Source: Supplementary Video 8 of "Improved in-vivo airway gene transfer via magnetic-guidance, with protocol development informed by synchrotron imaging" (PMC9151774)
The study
The authors use synchrotron phase contrast X-ray imaging to watch magnetic particles in rat tracheas under a magnet, and test magnet-guided lentiviral gene delivery.

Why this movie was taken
It follows shortly after Video 6, filmed in a recently killed wild-type Wistar rat (so this one is probably also post-mortem). MP5 particles (0.25 µm, 98% iron oxide; no virus) had been delivered. A single magnet above the trachea is moved right, then left, returned overhead (about 6-7 s of movie time), then moved across the trachea, in and out of the image plane. One greyscale 2D projection; no fluorescence. The rat is supine, mouth right, lungs left. The black line is the fluid-air interface, its white edge facing the lumen; cartilage rings have a pavement-like pattern. Field about 1.1 mm wide if uncropped. Playback is stated as 15-25x normal speed; no clock or scale bar is visible in the supplied frames.

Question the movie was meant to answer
Do particles at the airway surface respond to magnet movement, and does its direction matter?

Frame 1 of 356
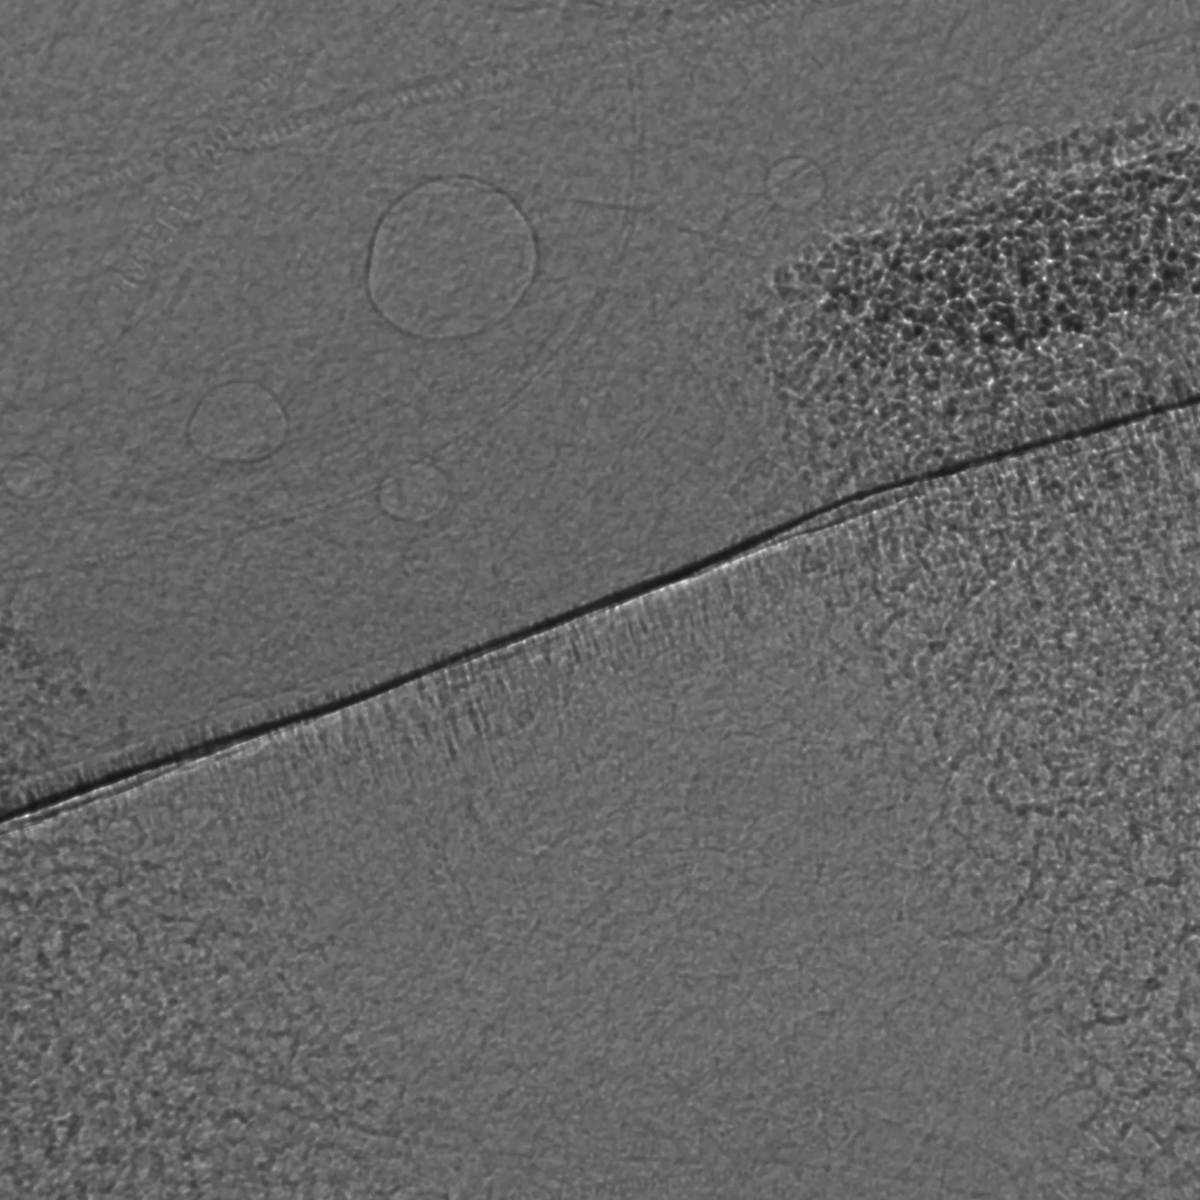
The rat trachea is seen side-on, with tissue above the black air-fluid interface and the air-filled lumen below. The wall is probably the ventral one, nearest the magnet, although the authors' caption calls it dorsal. C-shaped cartilage rings hold the airway open: chondrocytes in their matrix make the pavement texture of one ring toward the mouth and the edge of another toward the lungs. Similar texture over the lumen is probably the rings' side arms, superimposed by projection. In life, ciliated epithelium beneath a thin fluid and mucus layer sweeps trapped particles toward the mouth, which shortens the contact a gene vector has with cells. Cilia need not stop at death: excised rat tracheas still carried some coated 20 µm beads at about 2 mm/min [PMC6662859]. Magnetic force, gravity, adhesion and surface tension may therefore act against some remaining clearance.

MP5 particles appear already gathered at the surface. Fine, near-parallel bristles hang from the interface into the lumen, densest between the two rings, with shorter ones on its tissue side. At roughly 50 µm or more, if the field is uncropped, they are far too long to be cilia, and single 0.25 µm particles would not be resolved, so each is probably a chain of many magnetised particles joined end to end along the field. Their steep orientation fits a magnet overhead, but one frame cannot show movement. Moving the magnet will test whether the chains tilt, slide along the wall, or stay anchored.

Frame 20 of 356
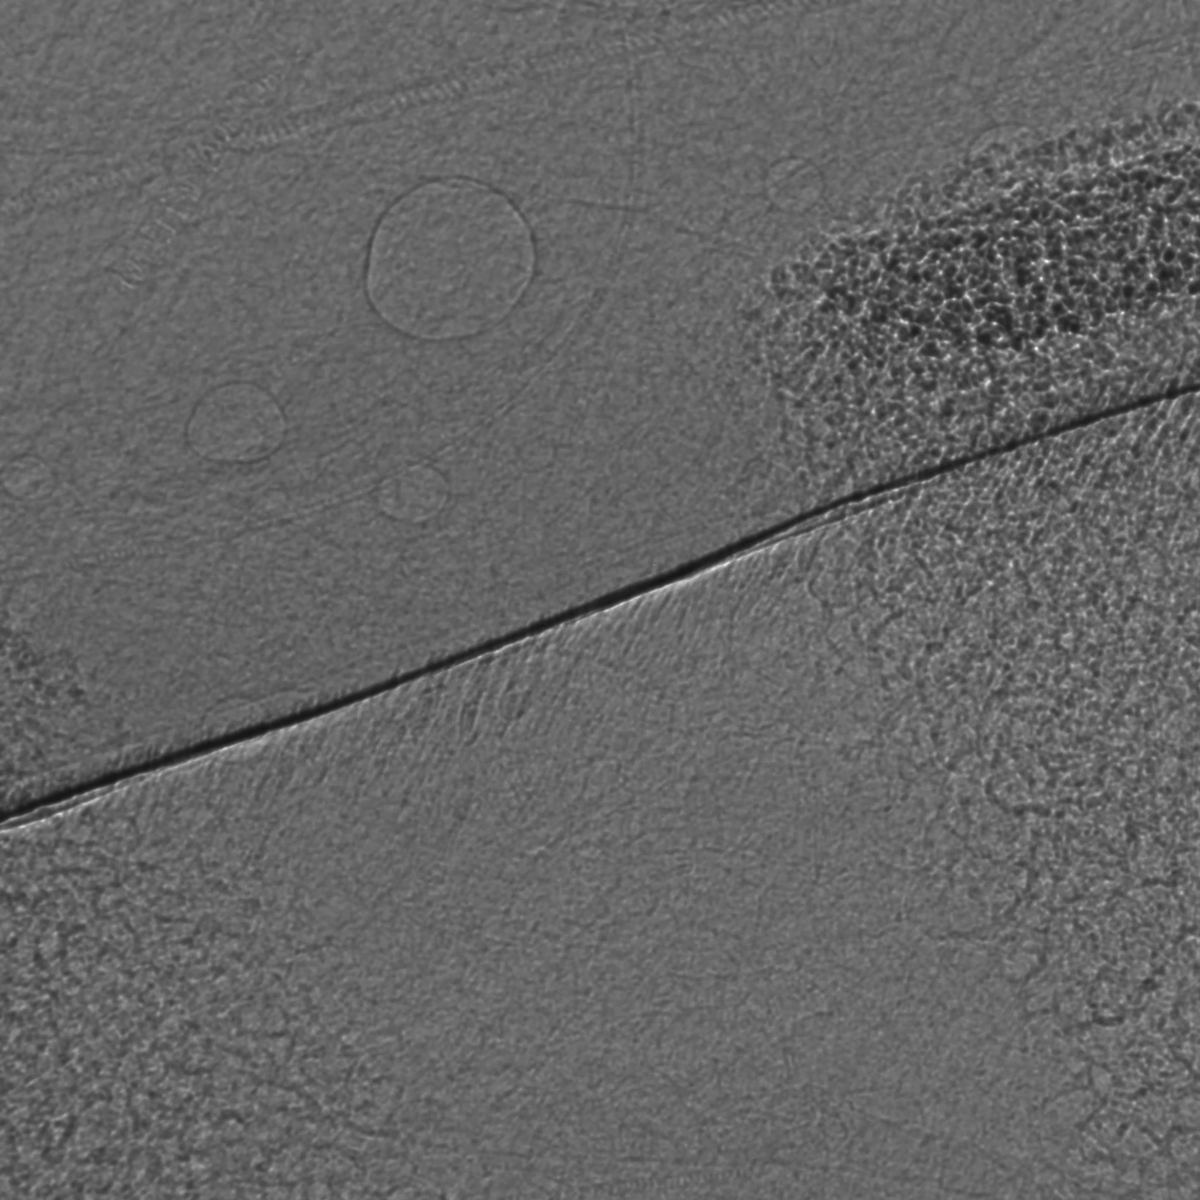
The MP5 chains are turning as the field turns. Between the two cartilage rings they begin roughly perpendicular to the wall, pass through vertical about midway through the interval, then lean with their free tips toward the lungs and their upper ends toward the mouth, some visibly bent. This fits the magnet's first move toward the mouth: magnetised particles in a chain align along the local field, so the chain's long axis comes to point up toward the magnet. Its free end therefore swings the opposite way.

The main cluster stays between the rings, so rotation dominates over sliding. Adhesion, mucus or surface tension probably holds the bases, and drag or that anchorage could explain the bending. The ring cartilage hardly shifts, so tissue motion cannot account for the tilt.

Under the mouthward ring, the air-fluid interface also rises slightly toward the wall, mostly late in the interval. The surface fluid there has probably thinned or been redistributed, perhaps as the tilting chains pull on it differently.

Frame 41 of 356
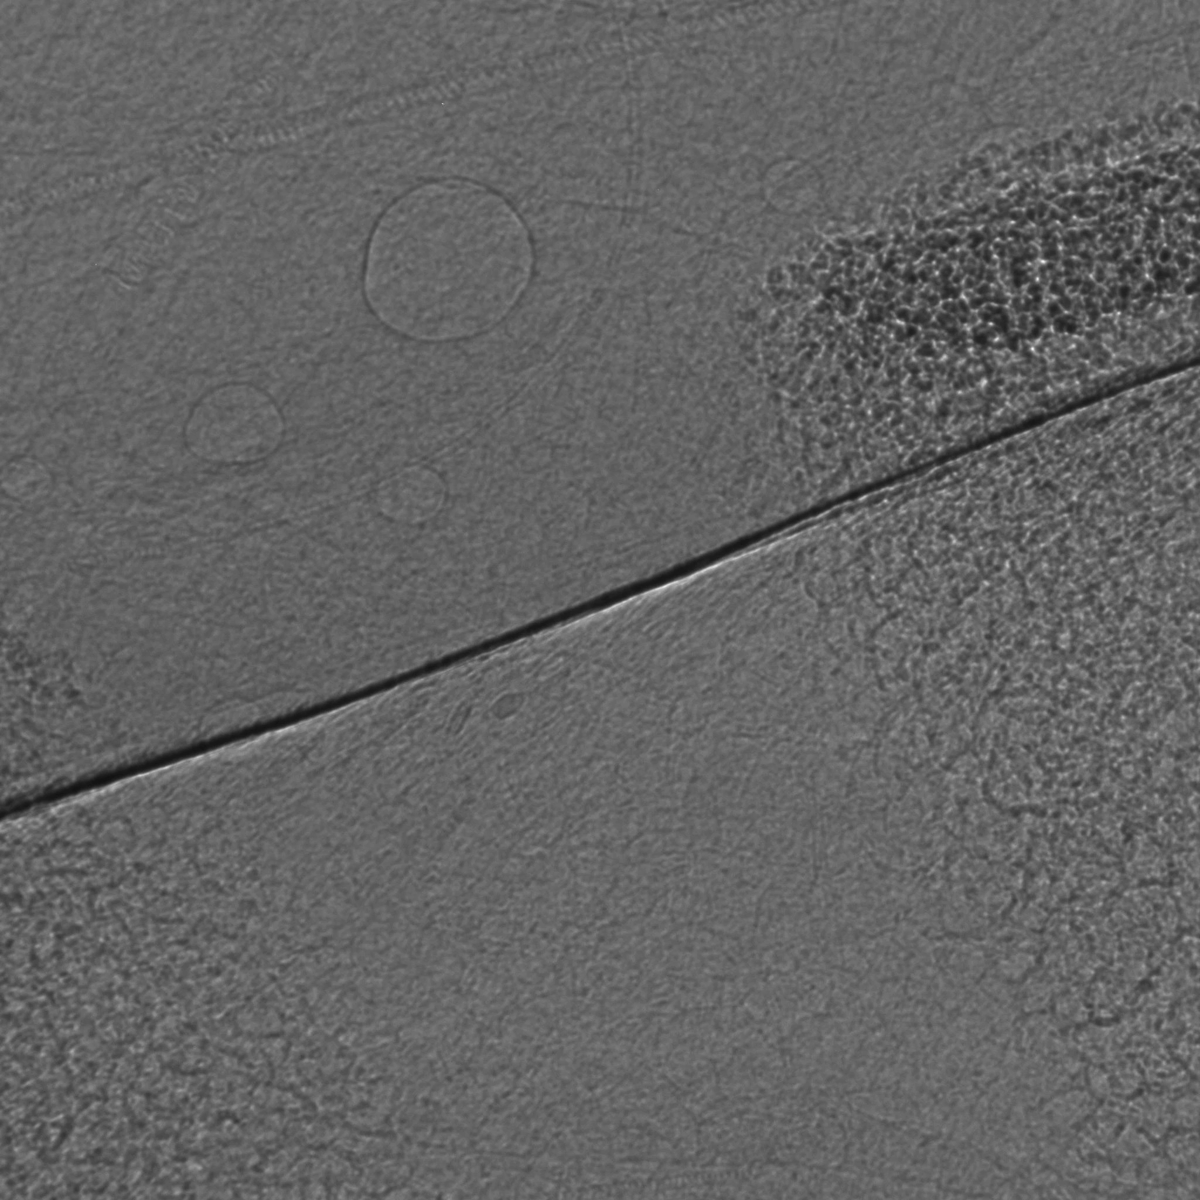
The MP5 chains keep rotating the same way until most lie almost along the airway surface. Between the rings, steep bristles become short, shallow streaks within about 15 degrees of the wall, their upper ends still toward the mouth. Chains under the mouthward ring flatten at much the same pace. This fits a magnet moving farther mouthward, so that its local field runs more along the trachea. The cluster has not visibly travelled toward the magnet, so alignment still outweighs transport. The chains' shorter reach into the lumen is probably mostly tilt, though some may have broken or merged.

The air-fluid interface moves toward the wall beneath the mouthward ring by roughly 20 µm at most, and slightly near the lungward ring, while the cartilage barely shifts. Upright chains probably held liquid out by capillarity; as they lie down, surface tension can draw the film flatter.

A small oval body, about 25 µm long, becomes clear among the chains as they flatten, with a narrower one beside it. Both were already faintly outlined while the chains were bent, so they were probably hidden rather than newly formed. They may be particle clumps or liquid droplets; their identity is uncertain.

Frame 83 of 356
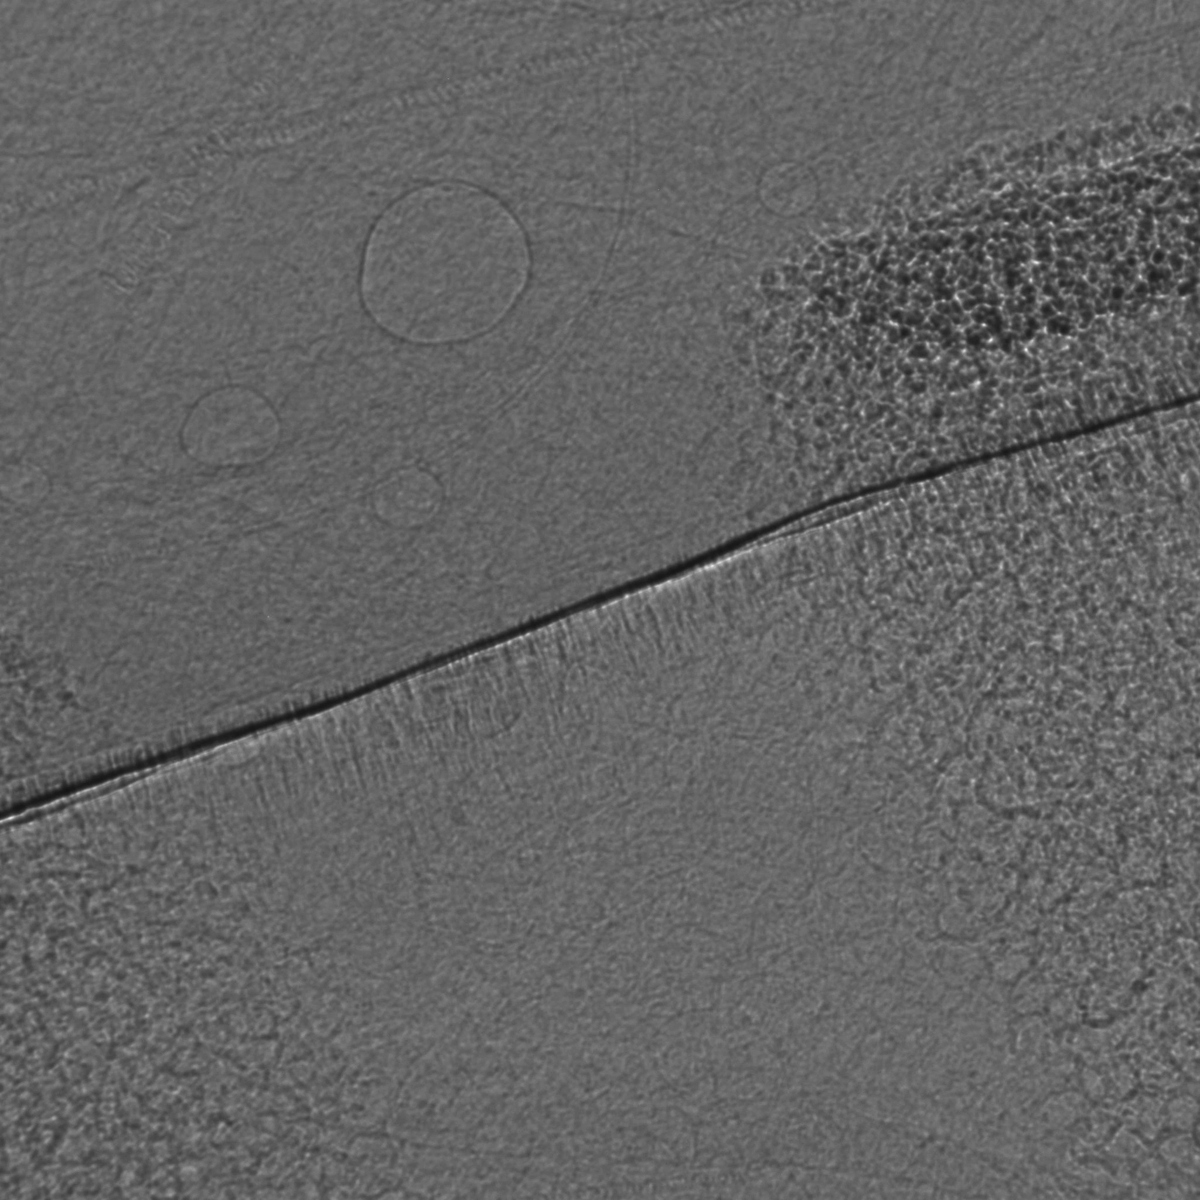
The MP5 chains stand up again, reversing the earlier rotation, which fits the magnet travelling back from the mouth side. Between the rings, the nearly flat chains first become oblique with their tips toward the lungs, then steepen until they stand roughly perpendicular to the wall, much as at the start. Chains beneath the mouthward ring steepen slightly earlier, perhaps because the returning magnet reaches them first. They mostly regain their reach without visible travel of the population, so tilt explains the earlier shortening better than lasting breakage.

Beneath the mouthward ring, the air-fluid interface moves back into the lumen by roughly 30 µm, while the cartilage stays almost still. Most of this shift precedes full uprightness. Its reversibility supports rising chains pushing or drawing the film outward, probably aided by surface tension. Bristles on the tissue side of the interface, which had lain flat, rise with those in the lumen. They are probably chains spanning the liquid layer or lying at another depth in projection, so the same field turns both groups.

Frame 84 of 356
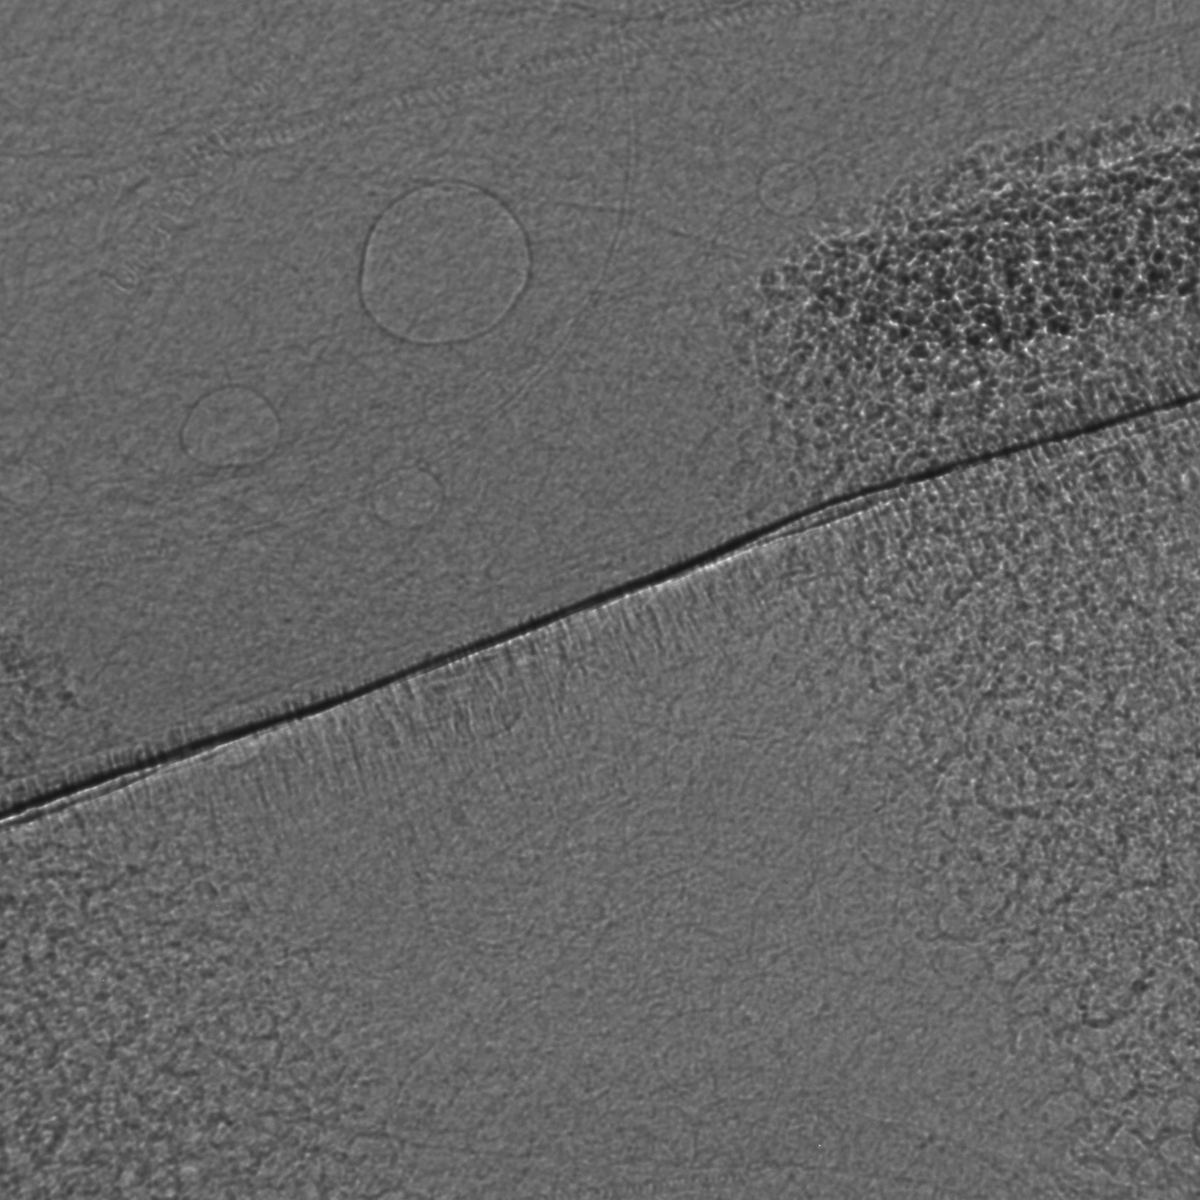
The MP5 chains are still turning over this single-frame step. Between the rings they rotate by about 3-4 degrees, bringing them almost exactly perpendicular to the wall, in the same sense as the preceding rise. Chains near the edge of the mouthward ring turn somewhat farther. The magnet is therefore probably still moving rather than paused overhead. The bristles on the tissue side of the air-fluid interface persist, as does the faint rounded outline among the chains, so neither was a one-frame artefact.

The interface shifts toward the wall by less than 0.5 µm and the cartilage stays in place, so the liquid film barely responds while the chains pass through upright. There is no sudden detachment or sweep of particles along the airway, consistent with chains that remain held at the surface while the field sets their angle.

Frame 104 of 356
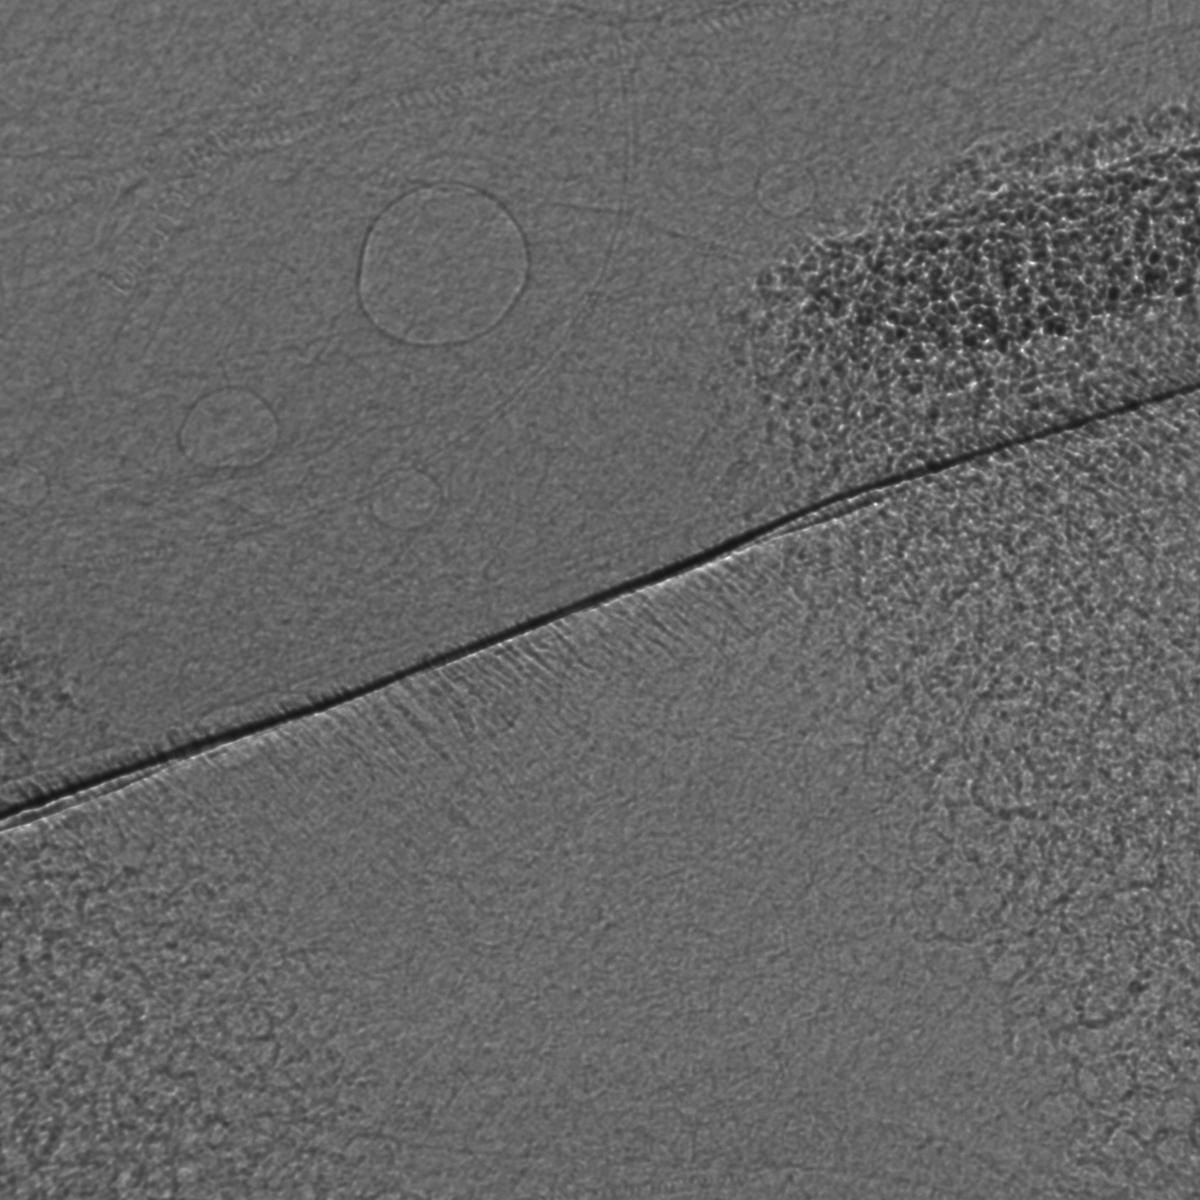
The MP5 chains now tilt the opposite way. From nearly upright, those between the rings swing until their free tips lean toward the mouth and their upper ends toward the lungs, the mirror image of the first tilt. This fits the magnet passing overhead and moving lungward, with the chains still aligning to its field. Most of the swing comes in the first half of the interval, then slows, and the chains remain oblique rather than flat. Those beneath the mouthward ring lean the same way. The population again stays between the rings, so magnet direction sets chain angle without visibly hauling particles along the airway.

Beneath the mouthward ring, the air-fluid interface draws back toward the wall by about 10 µm as the chains lean, while the cartilage barely shifts. Interface retreat with tilt in either direction strengthens the idea that upright chains hold liquid outward; a direct magnetic pull on particles in the film could also contribute.

